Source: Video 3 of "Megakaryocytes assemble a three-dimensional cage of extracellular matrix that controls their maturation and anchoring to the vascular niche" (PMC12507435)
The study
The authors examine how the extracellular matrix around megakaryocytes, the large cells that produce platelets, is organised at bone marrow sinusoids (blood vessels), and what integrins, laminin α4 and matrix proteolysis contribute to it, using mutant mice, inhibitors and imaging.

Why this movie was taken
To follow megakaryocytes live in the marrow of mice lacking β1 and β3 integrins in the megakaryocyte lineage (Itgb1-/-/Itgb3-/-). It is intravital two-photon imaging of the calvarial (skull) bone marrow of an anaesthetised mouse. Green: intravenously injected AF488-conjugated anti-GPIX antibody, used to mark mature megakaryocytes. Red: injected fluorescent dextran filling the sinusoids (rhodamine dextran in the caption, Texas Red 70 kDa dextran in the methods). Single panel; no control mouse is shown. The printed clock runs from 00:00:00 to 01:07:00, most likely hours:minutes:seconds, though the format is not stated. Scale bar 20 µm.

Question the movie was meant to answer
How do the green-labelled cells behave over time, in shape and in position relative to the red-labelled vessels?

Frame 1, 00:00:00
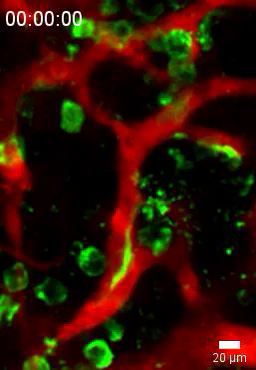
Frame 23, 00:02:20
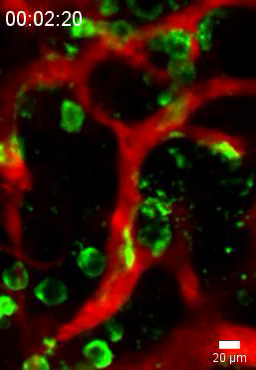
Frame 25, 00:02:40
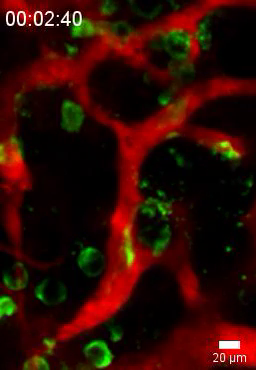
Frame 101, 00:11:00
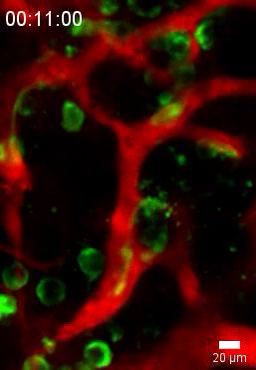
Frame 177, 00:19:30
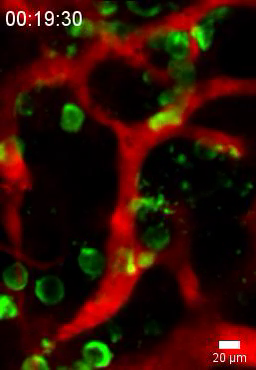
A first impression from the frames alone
A small body beside the vessel fades as the intraluminal mass leaves, so it may be the extravascular remainder of the same cell. Seen: a round GPIX body about 10 µm across sits just outside the dextran from frame 1 to about frame 190. The large mass then forms beside it (frames 208-294). It stays as a signal outside the dextran, attached to the rear of the mass, until about frame 466. It dims in frames 484-518 and is absent from frame 535 onward. A fainter neighbour about 20 µm away in the tissue persists, so simple focal loss is less likely. Inference: the last extravascular part of the cell may be draining through a narrow opening in the wall, so the movie may contain the entry step that my summary called unseen. Established: megakaryocytes normally cross sinusoid endothelium through small openings. A separate small cell that was hidden and then swept along is the main alternative.

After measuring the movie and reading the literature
Fading lobe behind a departing marrow cell
In one event, a dim lobe at the rear of a platelet-making cell, lying over the mapped edge of a marrow vessel, fades as the cell is carried away and a last strand lets go, but the vessel picture is a frozen image and signal passing from lobe to cell could not be shown.

Two tests that the claim needs failed or could not be run. The vessel channel does not change: red varies by 1.9% through the movie and is not displaced even where a cell fills the vessel, while Figure 4D shows dextran almost gone by 0:34 and not visible later. The movie appears to carry one red image under every green frame, so 'outside the dextran' means outside a frozen outline. And transfer of signal from outside to inside is not established. It appears when the cut between rear and mass follows the neck (lobe 9.7k to 3.4k, knob 40.9k to 56.7k), but fixed cuts give knob changes of +10% to -7%, and step-by-step the two parts vary together. There is no z-stack to test a wall crossing.

What is seen is one event in one movie. A small GPIX-positive body sits on the tissue side of the upper branch from the first frame, fixed at (164,101) where it can be fitted up to frame 191 and visible to about 251. The bright mass then covers it. The dim lobe seen after frame 477 lies about 10 µm along the wall. The first reader joined two sightings across some 200 frames; they may be different objects.

The late sequence is firmer. At frames 475-477 the main mass separates from a bright rear knob except for a thin neck. A dim lobe remains against the knob on the tissue side. It is not symmetric blur at frame 497: 95 on that side, 0-7 opposite. Over frames 479-525 it falls to 0.47 of its start, more than 21 of 21 other green regions (0.67-1.21). At frame 527 the knob is continuous with the mass, and a strand at the wall is gone between 1:03:00 and 1:03:30. The final trace at frame 541 coincides with a focus jump, and the neighbour used by the first reader as a control also dims.

The best reading is the rear of one megakaryocyte held at the wall and then released. Whether it was outside the vessel is close to even. Whole-megakaryocyte entry was filmed in RhoA-null marrow (PMC5481742), and a mostly luminal cell with a small remainder in tissue was resolved by EM (PMC6211653). The source paper claims exit of the marrow from this movie without describing the rear. What is left as new is the time course of one rear release. A z-stack with a live vessel or endothelial label would settle it.

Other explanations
(a) Wholly intraluminal rear: the frozen mask may misplace the wall if the cell distends the vessel or the lumen lies at another depth. For: frozen red and a shallow red slope at the lobe (about 20-100 over 25 px). Against: the lobe is a distinct, dim, rounded piece at an almost fixed site. About 45%.

(b) A separate small GPIX-positive cell or platelet aggregate swept along. For the early body: compact and separate at frame 1, 9-11 px from the late lobe; about 50%. For the late lobe: no measured exchange with the knob, but contact and timing fit one object better; about 20-25%.

(c) Focus change alone. For: the 539/541 jump, the neighbour's dimming, and positively correlated lobe and knob fluctuations. Against: other green regions mostly hold steady while the lobe halves. About 10-15%. A tilt or depth change of the rear alone is not excluded.

(d) Blur from the saturated mass: likely explains part of the outside signal at frames 241-475, which drops sharply at 475-477 as the knob narrows. It does not explain the asymmetric lobe at 477-509.

(e) A platelet clump or thrombus held at the wall: not excluded, no nuclear marker. About 10-15%.

These overlap and do not sum to 100%.

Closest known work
NEAREST: PMC5481742 (opened, selected passages). Intravital two-photon of skull marrow in RhoA-/- mice: entire megakaryocytes transmigrate into the sinus and stay in the lumen for up to 30 min. Same: whole-cell entry in a megakaryocyte mutant, same method. Differs: RhoA mutant; the passages read do not describe how the rear detaches. Its movies were not viewed.

PMC6211653 (opened, selected passages). Intravital correlative EM: over 90% of entry is as large protrusions, and one cell in 'the final stages of intravasation' has only a small region left in the parenchyma. Same: a small remainder of a mostly luminal cell, there proven in 3D. Differs: not integrin-null, and an EM endpoint in the passages read.

PMC12507435, the source paper (opened): exit claimed, rear not described.

PMC8063926, protrusion across the wall (abstract opening only).

LEFT AS NEW: only the time course of one rear lobe fading and one strand releasing in an integrin β1/β3-null field.

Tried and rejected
Lobe-to-knob transfer: supported with a moving cut, not supported once the cut is fixed or changes are compared step by step; no longer claimed.
In-plane drift: none measured, but the test used red, which is frozen, so it says nothing of green drift. Fixed green cells stay in place by eye.
Whole-movie inside/outside budget: rejected; both rise together and about 10% of inside pixels saturate.
One body throughout: not shown; lost after about frame 261, late lobe 9-11 px away.
Neighbour as focus control: weak, it halves late; replaced by 21 other green regions.
Blur as sole cause: rejected at 477-509 by asymmetry; at 519 the asymmetry is weaker and has rotated.
Several fixed-site ROIs in checks (including 'iso MK') missed their cells and are not used.
Other movies: not comparable.

